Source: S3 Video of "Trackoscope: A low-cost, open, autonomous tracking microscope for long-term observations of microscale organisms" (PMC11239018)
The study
The authors build a cheap microscope whose motorised XY stage moves the optics to keep a user-selected organism in view (image-based tracking, OpenCV), and test it on organisms of different size and speed.

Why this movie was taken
It compiles tracks of live, unlabelled protists in spring water at about 24 °C, in open dishes. After a title card come captioned clips of Blepharisma (about 75 min track), Bursaria, Stentor, Spirostomum (bright field and dark field) and Actinosphaerium eichhorni with Paramecium in the same dish. The clip order is not certain from the caption; the last usable frame is Actinosphaerium, labelled about 5 h (5.5 h in the paper) at 64x speed, scale bar 100 µm. Illumination is bright field unless dark field is stated; there is no fluorescent marker. Because the optics follow the organism, background shifts can reflect stage motion. Other clips' speeds and scales are unknown unless printed.

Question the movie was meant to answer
Can each organism be kept in view, and what do its shape, movement and interactions with anything nearby look like over time?

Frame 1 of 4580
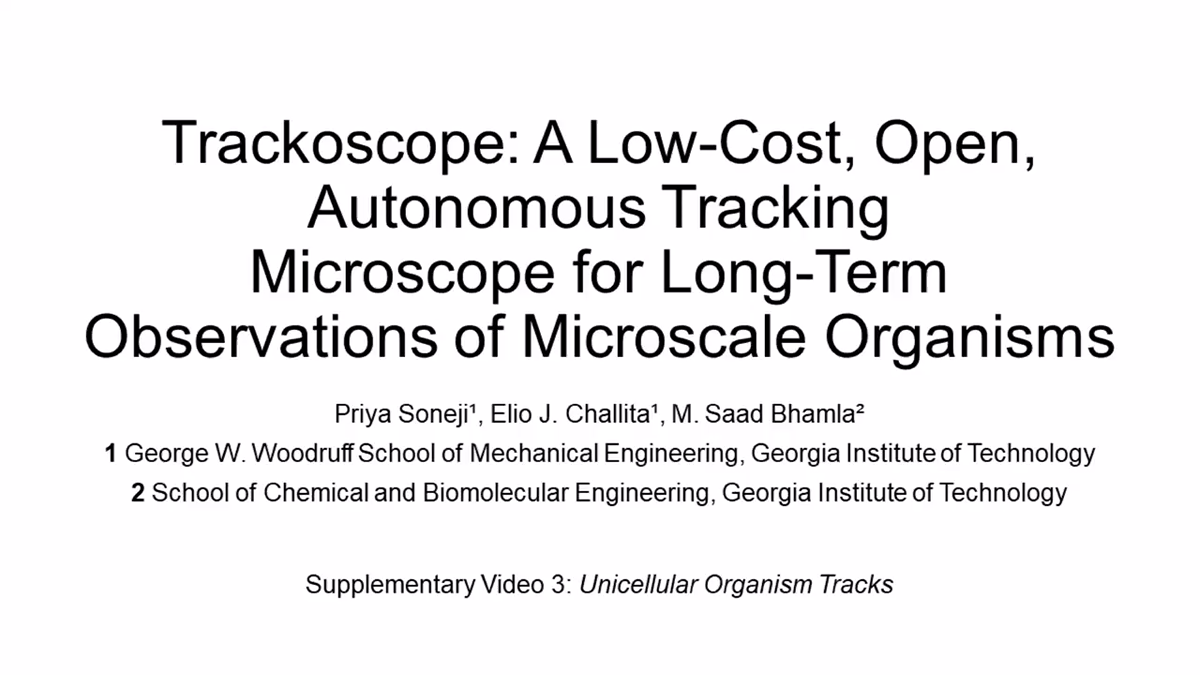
The system is a set of large free-living protists, each a single cell that must swim, feed, sense and control its water content without tissues. Blepharisma, Bursaria, Stentor and Spirostomum are ciliates: from other work, dynein-driven cilia beat in coordinated waves to propel them, while a band of compound oral cilia sweeps food toward the mouth. Membrane potential and calcium set the direction of beating, so a cell that meets an obstacle can back up and turn. Stentor and Spirostomum can also shorten within milliseconds when calcium triggers their contractile myonemes. Actinosphaerium works differently. This heliozoan holds out axopodia, stiffened by microtubule bundles, that catch prey on contact and draw it to the cell body, and Paramecium sharing its dish is potential prey.

The experiment asks whether a stage that follows one unlabelled cell can reveal its shape, path and encounters over minutes to hours. Contrast will come from the cell's own absorption and scattering, and because the optics travel with it, displacement must be judged against the surroundings.

No organism is visible yet: the opening frame is only a title card announcing "Unicellular Organism Tracks", so it says nothing about the cells' starting state.

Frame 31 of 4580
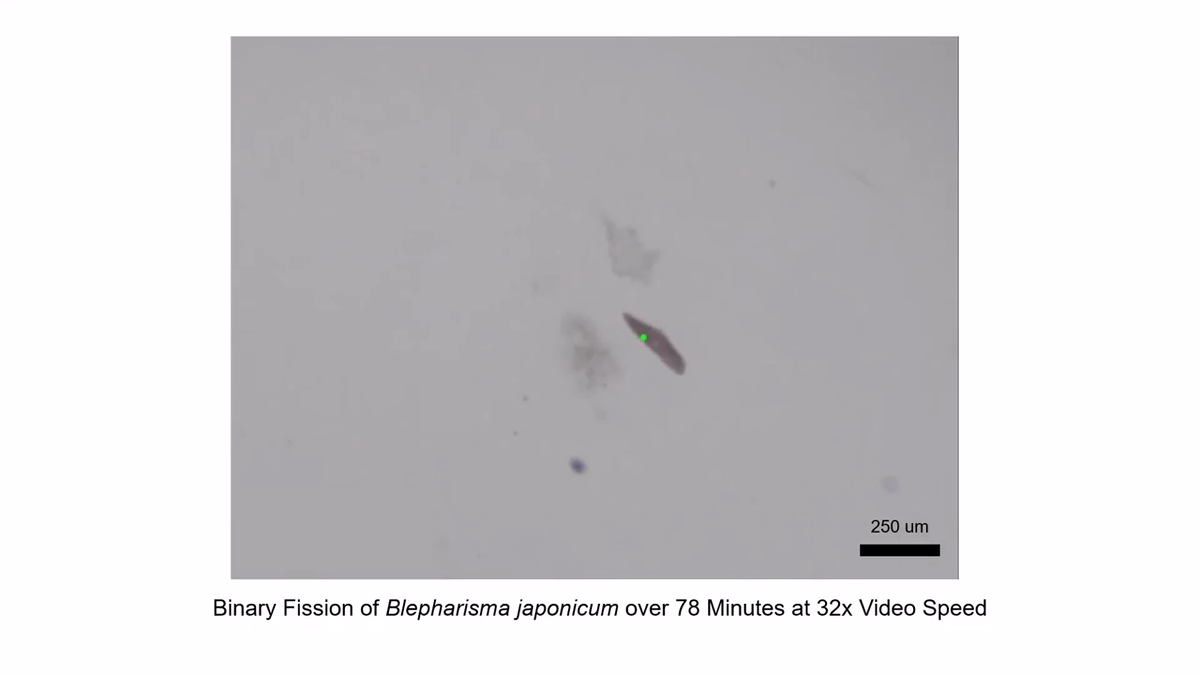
The first organism is a *Blepharisma japonicum* that the caption says will divide, but it is still one undivided cell. It is spindle-shaped, about 260 µm long by the scale bar, with no cleavage furrow. It absorbs light strongly without any stain, as expected from blepharismin, the pigment this ciliate stores in granules beneath its cortex.

The cell stays beside the same loose debris and only changes its angle slightly. Because the debris also holds its place, the cell really is lingering rather than being kept centred by the stage. A second, similarly pigmented cell nearby leaves the view meanwhile, so neighbours can swim away in these conditions. The tracked cell may be feeding or resting against the substrate, or slowing ahead of fission. In other work, ciliates build a second oral apparatus and reorganise the macronucleus before they constrict; neither can be resolved here. The dot on the cell is the tracker's mark, not an organelle.

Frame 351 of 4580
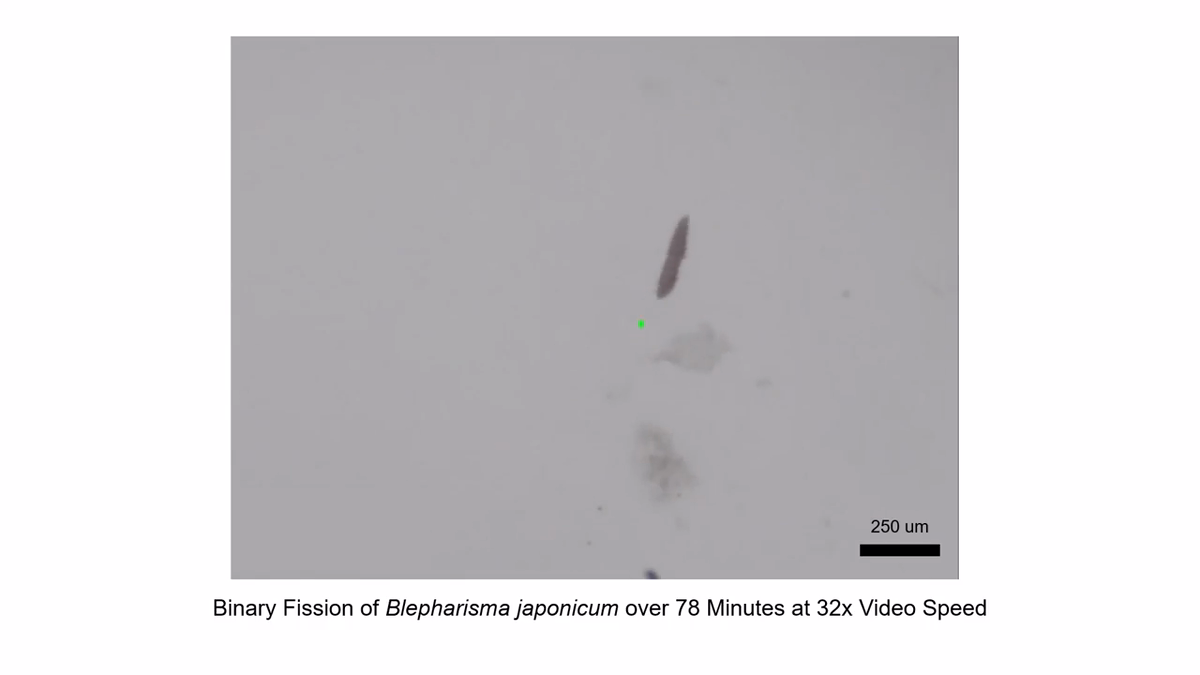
The *Blepharisma* first lingers at debris, then breaks into a full turning loop, still as one undivided cell. By the caption's 78 minutes the interval lasts about 23 minutes. Measured against the fixed haze, the cell moves up to the debris flake and stays against its edge for just over half of that time. Then, within about four minutes, it slides past, swings its axis steadily through more than 300° in one direction, and circles back across the flake before leaving again. The loop is only about 400 µm wide, so net progress is just over two body lengths although the path is much longer.

Its tapered end, normally the anterior in this genus, leads, so body cilia are probably driving forward motion with a sustained turning bias. A one-way circle, without backing up, differs from the back-and-turn avoidance known in other ciliates. The flake turns as the cell arrives while the other debris keeps its place, so contact or ciliary current probably pushes it. The pause fits grazing, but no ingestion is visible.

Several other pigmented cells cross the view meanwhile, so lingering is not general here. The tracked cell stays about 260-270 µm long; slight mid-body unevenness is too faint to call a furrow.

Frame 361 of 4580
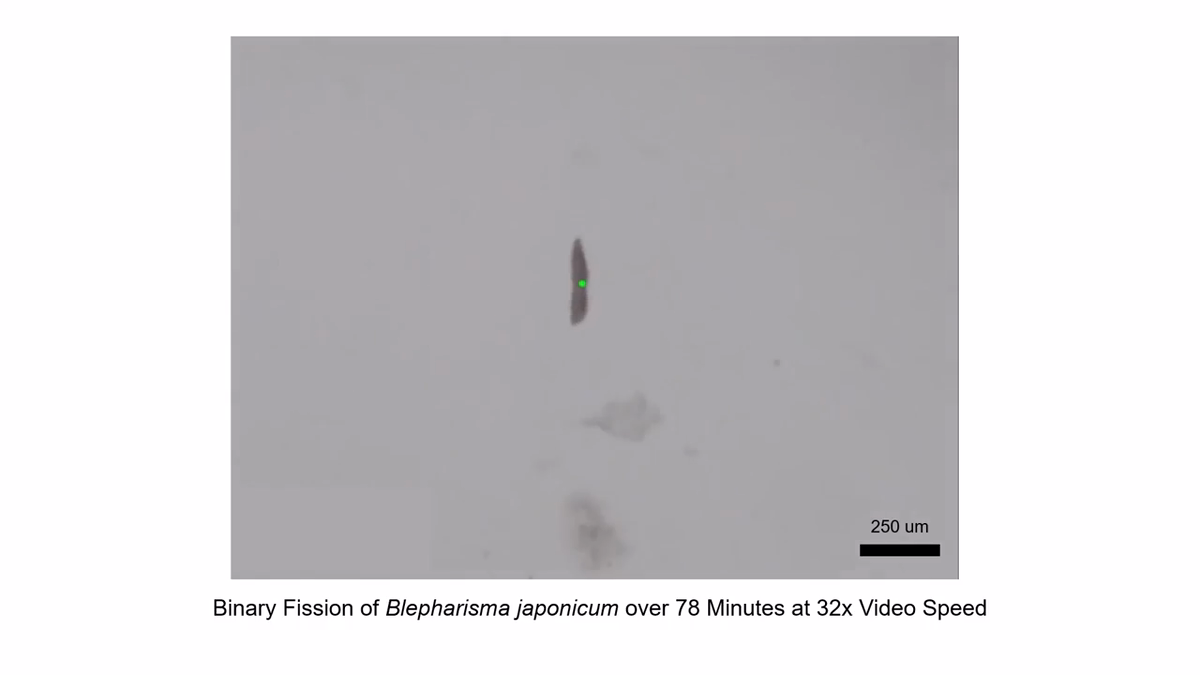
The *Blepharisma* is still gliding forward as one cell, and it may now be showing the first sign of its division site. Measured against the debris flake, it advances about 150 µm, just over half a body length, tapered end leading, while its axis swings by roughly 15-20°. Most of this comes early, and then it nearly holds its place. Because the flake and haze keep their spacing, the larger shift of the scene is the stage recentring the cell. Body cilia are therefore probably still beating and steering.

Length remains about 270 µm, but the cell looks slimmer, with a shallow waist near mid-body where the earlier unevenness lay. In other ciliates, a contractile ring of cortical filaments tightens at the fission zone, and this waist could be its beginning. A slight bend, or the oral groove seen from a new angle as the cell rolls, would look similar, and the tracker mark partly covers the site. Persistent deepening would favour fission.

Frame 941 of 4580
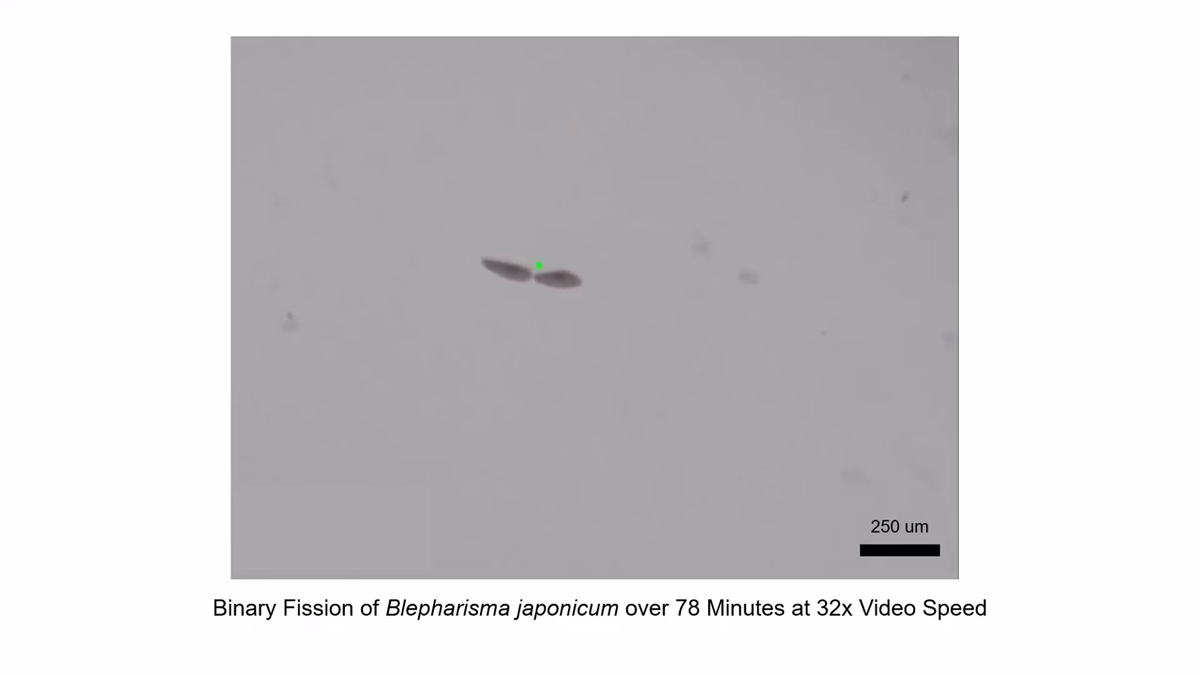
The *Blepharisma* is dividing. The faint waist seen earlier has deepened steadily into a real fission furrow, which rules out a bend or a rolled view of the oral groove. It tightens until two spindle-shaped halves, each roughly 150-165 µm long, meet at a thread-like bridge. Whether any cytoplasm still connects them cannot be resolved. The pair spans about 315 µm, up from 270 µm, so the halves lengthen as the furrow closes. A cortical filament ring probably drives the constriction, while growth of the ciliary rows along the body probably helps the elongation.

Swimming continues throughout with the original tapered front leading, so the halves still move together, the anterior daughter ahead. Against nearby debris the pair creeps while the waist narrows, then covers about two body lengths in the last third. The halves finally sit at a slight angle, as if hinged. In other ciliates, daughters pulling on such a bridge help break it, which may be starting here. Nuclear division is not visible.

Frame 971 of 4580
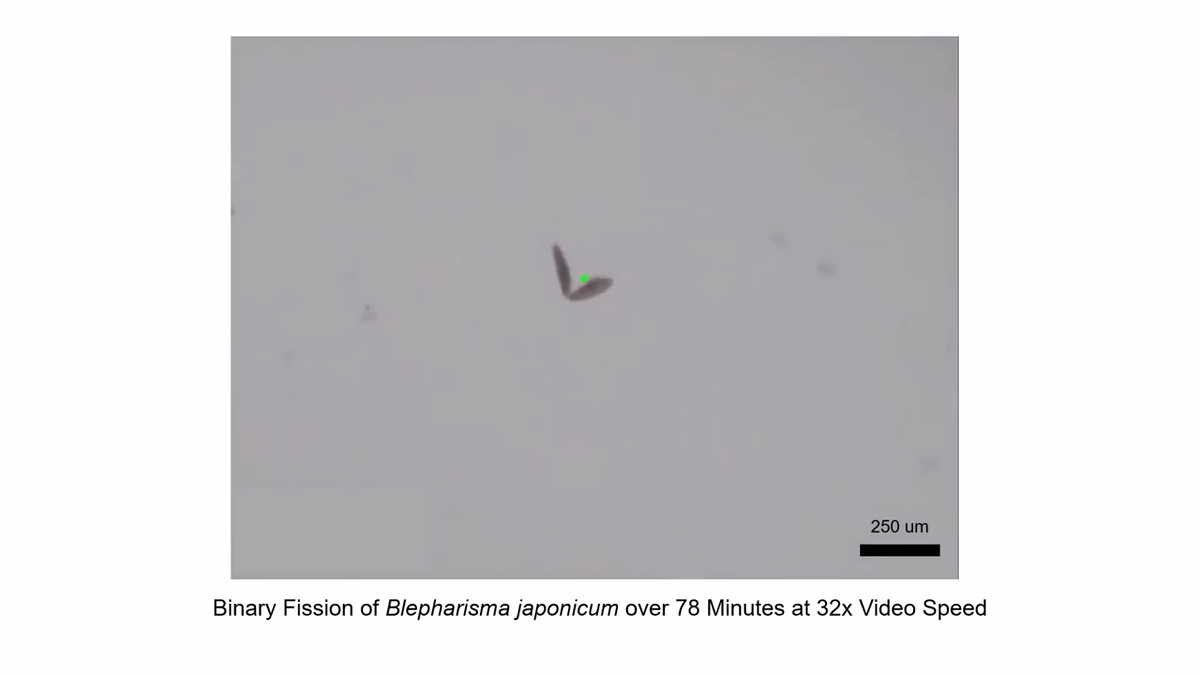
The daughters are still joined, but they fold sharply at their bridge, so it now acts as a flexible hinge. They first hold their nearly straight line. They then jackknife to roughly a right angle in one short burst, tighten slightly to about 80-90°, and stop.

Judged against the debris, the anterior daughter's front tip barely moves, while the posterior daughter's free end travels about 145 µm toward it and the hinge swings aside. This probably means the posterior daughter's cilia drive it forward while the anterior one stalls, so the chain buckles at its weakest point. Independent steering by either daughter would look similar. Each cell keeps its spindle shape and length, about 160 and 145 µm, so the bending is confined to the bridge.

This is better evidence than the earlier slight angle that the daughters are moving separately. Such bending could strain and help break the bridge, but no gap has opened yet.

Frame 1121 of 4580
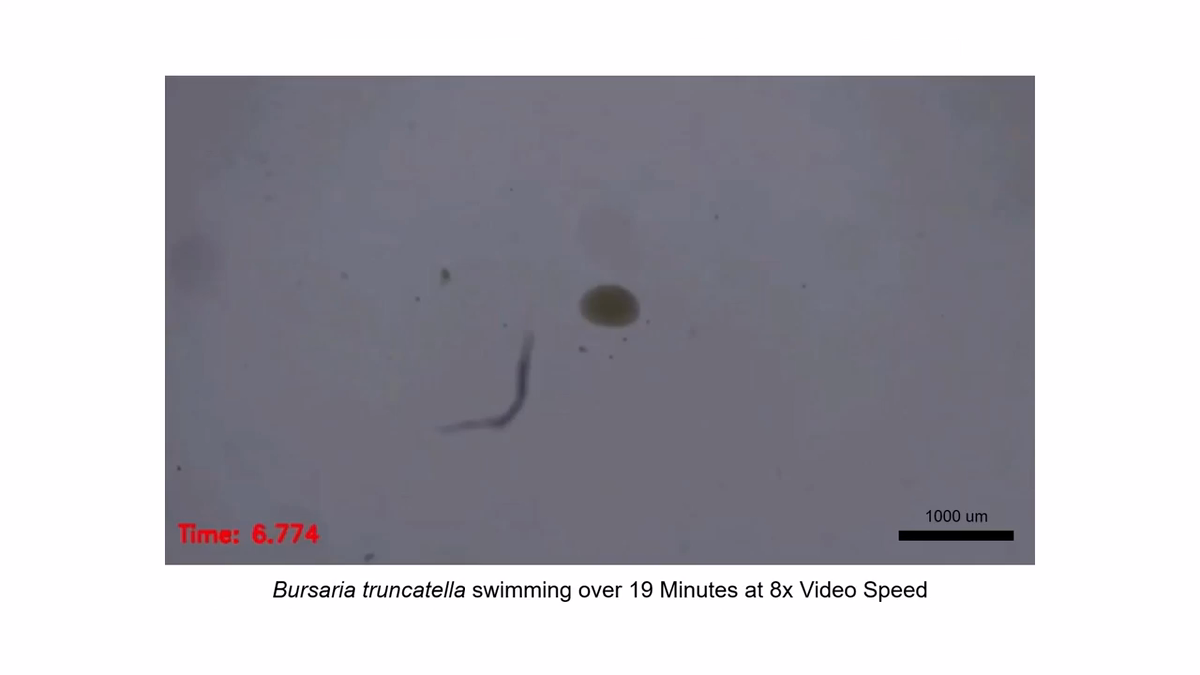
The *Blepharisma* daughters separate, so fission is completed. They stay folded for about five minutes, then swing open into a nearly straight chain and swim. Measured against debris the chain shuttles several hundred micrometres, reversing its heading within about a minute. The slightly longer daughter, about 170 µm against 150 µm, stays in front, so it is probably the anterior one towing the other. Twice more the chain bends at its bridge, lastly with the daughters folded sharply together. In the next view, about half a minute later, they lie roughly 330 µm apart at their nearest ends, each a complete spindle pointing its own way. This is near 77 minutes by the caption. Repeated bending and pulling by independently swimming daughters probably helped break the bridge, but the break itself falls between views, so its cause is not seen.

The next organism is *Bursaria truncatella*, a much larger ciliate: its ovoid body is about 520 by 370 µm. It absorbs light strongly, probably because of a thick, food-filled cytoplasm. In other work, this predator sweeps ciliates such as *Paramecium* into its large oral cavity. An elongated, bent body about 1 mm long lies nearby; one view cannot tell an organism from debris.

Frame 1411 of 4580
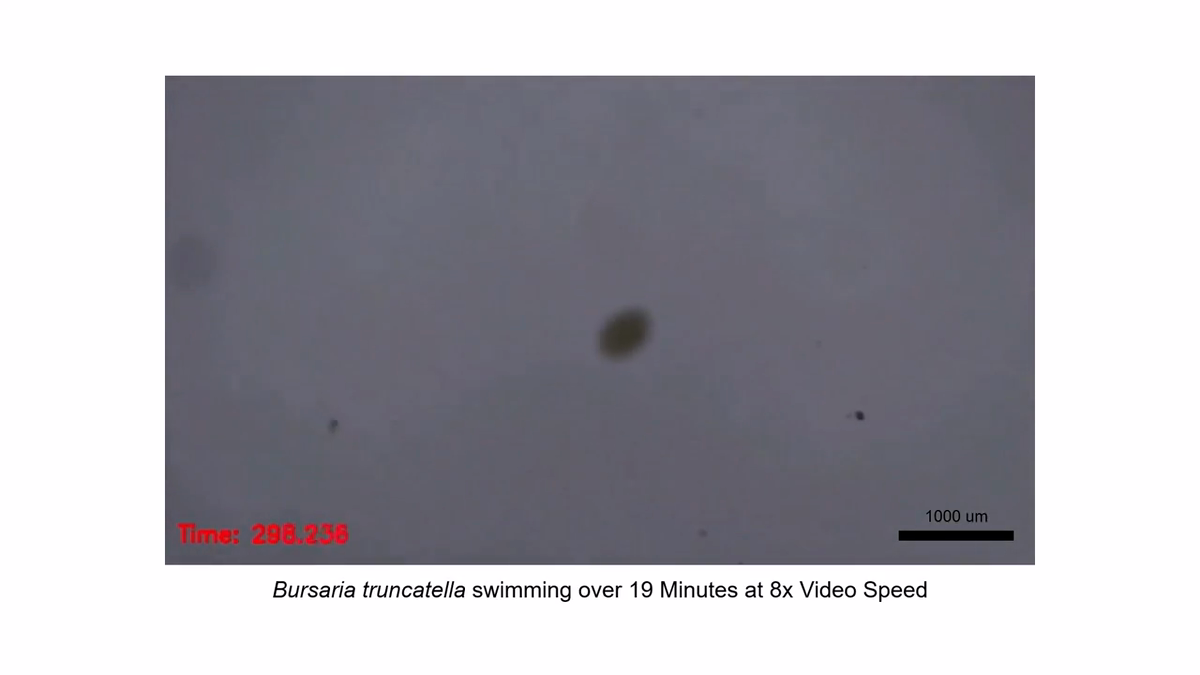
The *Bursaria* swims through the depth of the water as well as across the dish, turning in three dimensions over about five minutes. In the first 25 s it swims to within about a tenth of a millimetre of the long bent neighbour, leaves, and returns beside it before moving away for good. The neighbour keeps the same shape and spacing from a nearby speck throughout, so it is probably debris or an immobile organism, and no feeding follows. Debris then keeps changing around the cell, so it is probably covering millimetres.

Its outline alternates repeatedly between an oval up to about 650 µm long and a nearly round 430 µm, often within 10-30 s, while its width stays near 370-405 µm. Rounder views tend to be darker against the surrounding water, so the cell is probably pitching toward end-on, with light crossing more cytoplasm, rather than contracting. Changing sharpness suggests it also shifts in depth. Many ciliates steer along helical paths through asymmetric ciliary beating; repeated pitching fits that, but no complete helix is resolved.

Blurred elongated bodies pass later, probably at other depths. No capture is visible.

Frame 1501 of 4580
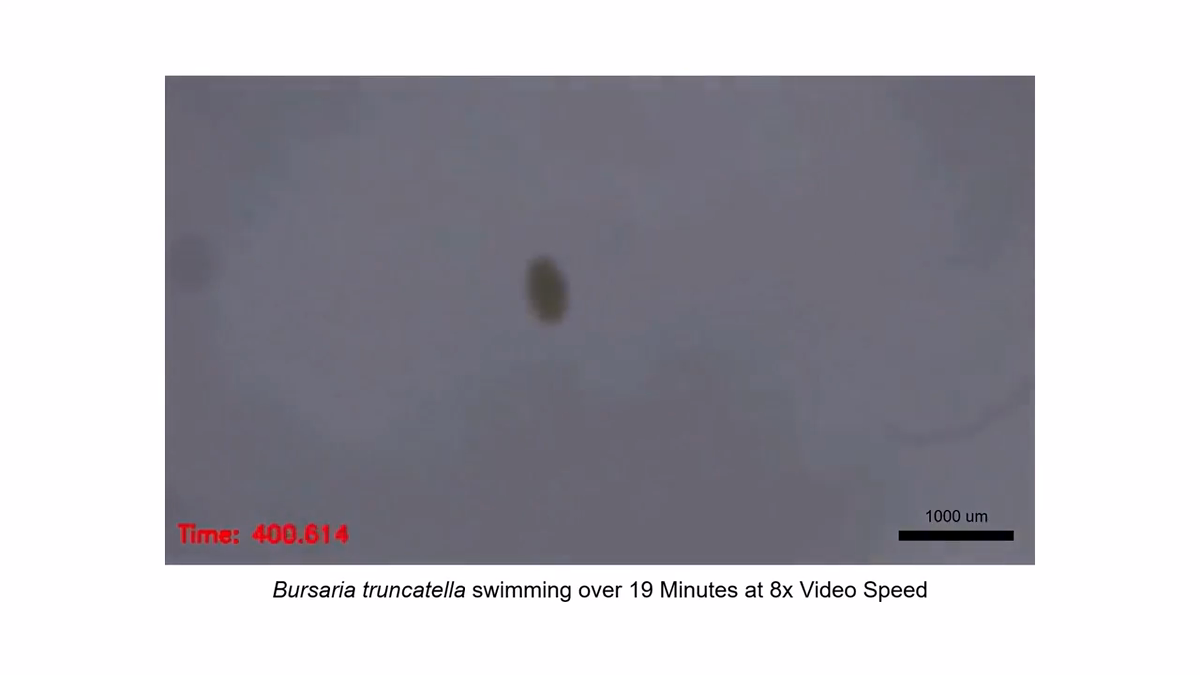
The *Bursaria* cruises past structures in its dish, and these fixed landmarks show that its path is real. At 307 s the cell lies across the edge of a long transparent bar, probably part of the dish, and is partly seen through it. By 315 s it is about 1.4 mm beyond the square end of a bar. If this is the same bar, it covered at least 4.5 mm in 8 s, or about 0.5 mm/s, so ciliary swimming can be fast. It then slows beside the bar's end, shifting only about 0.5 mm net between 315 and 332 s. It reappears near landmarks at 375 s and by 384 s is about 0.3 mm from a long straight boundary, probably a wall or moulded ridge. By 401 s no landmark is in view. How it left the boundary is not resolved, so a calcium-triggered ciliary reversal cannot be inferred.

The body alternates between an oval about 600 µm long and a rounder 470 µm outline at 367 s, while its width stays near 370-390 µm. That again fits pitching in depth under continued ciliary propulsion rather than contraction. The cell looks paler beside the structures partly because exposure rises there.

A faint, curved neighbour lies far off; no feeding is visible.

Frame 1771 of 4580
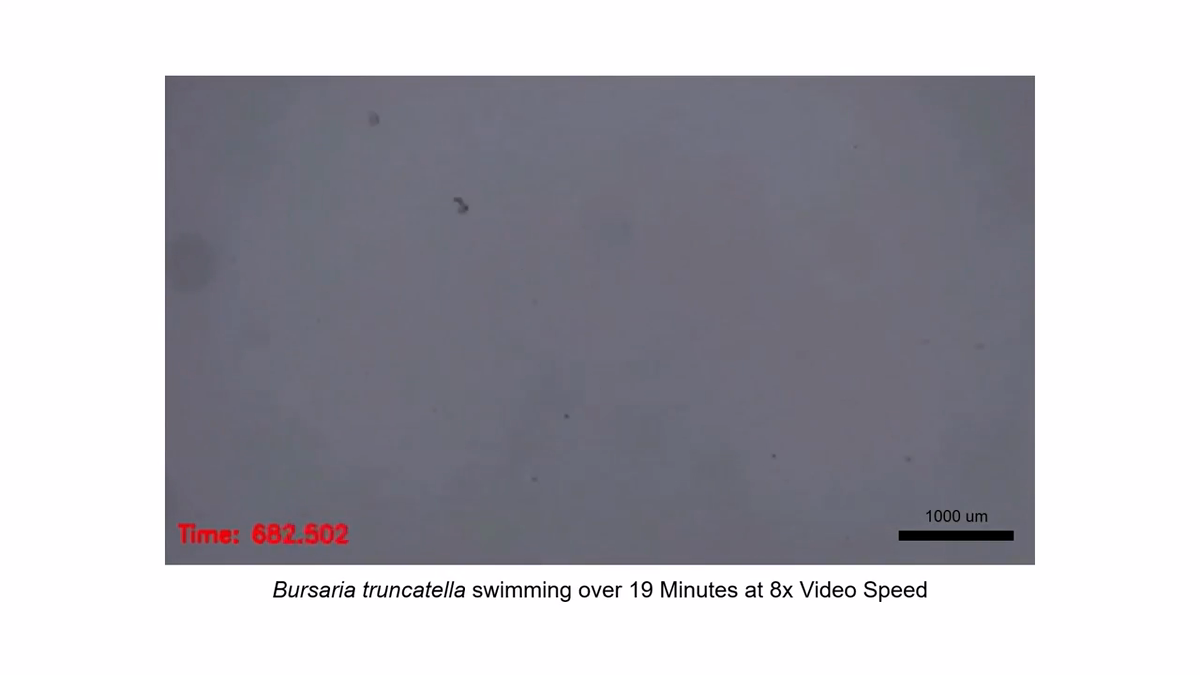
The *Bursaria* keeps swimming and turning, then drops out of the field between 674 and 683 s. Before that, its path probably loops. A distinctive elongated debris particle with a small speck beside it lies about 1.6 mm away at 537 s, is out of view at 589 s, and reappears only about 0.6 mm from the cell at 640 s. If it is the same particle, the cell moved away and came back. Curved ciliary swimming could produce this, as could separate turns; the path between is not resolved.

Its length varies between about 400 and 650 µm while its width stays near 350-415 µm. It is almost round around 409-435 s and for moments later, again fitting pitching. At 640 s both cell and debris look sharper, so the cell may have come to the debris's depth.

Just before the loss the cell is well inside the field. A comma-shaped debris piece, if it is the same one throughout, jumps nearly 3 mm across the view in the last step, while the cell had been swimming away from it on the other side at roughly 0.15 mm/s. The stage probably moved the wrong way, so the empty field does not show an escape burst. No lysed remains or predator are visible.

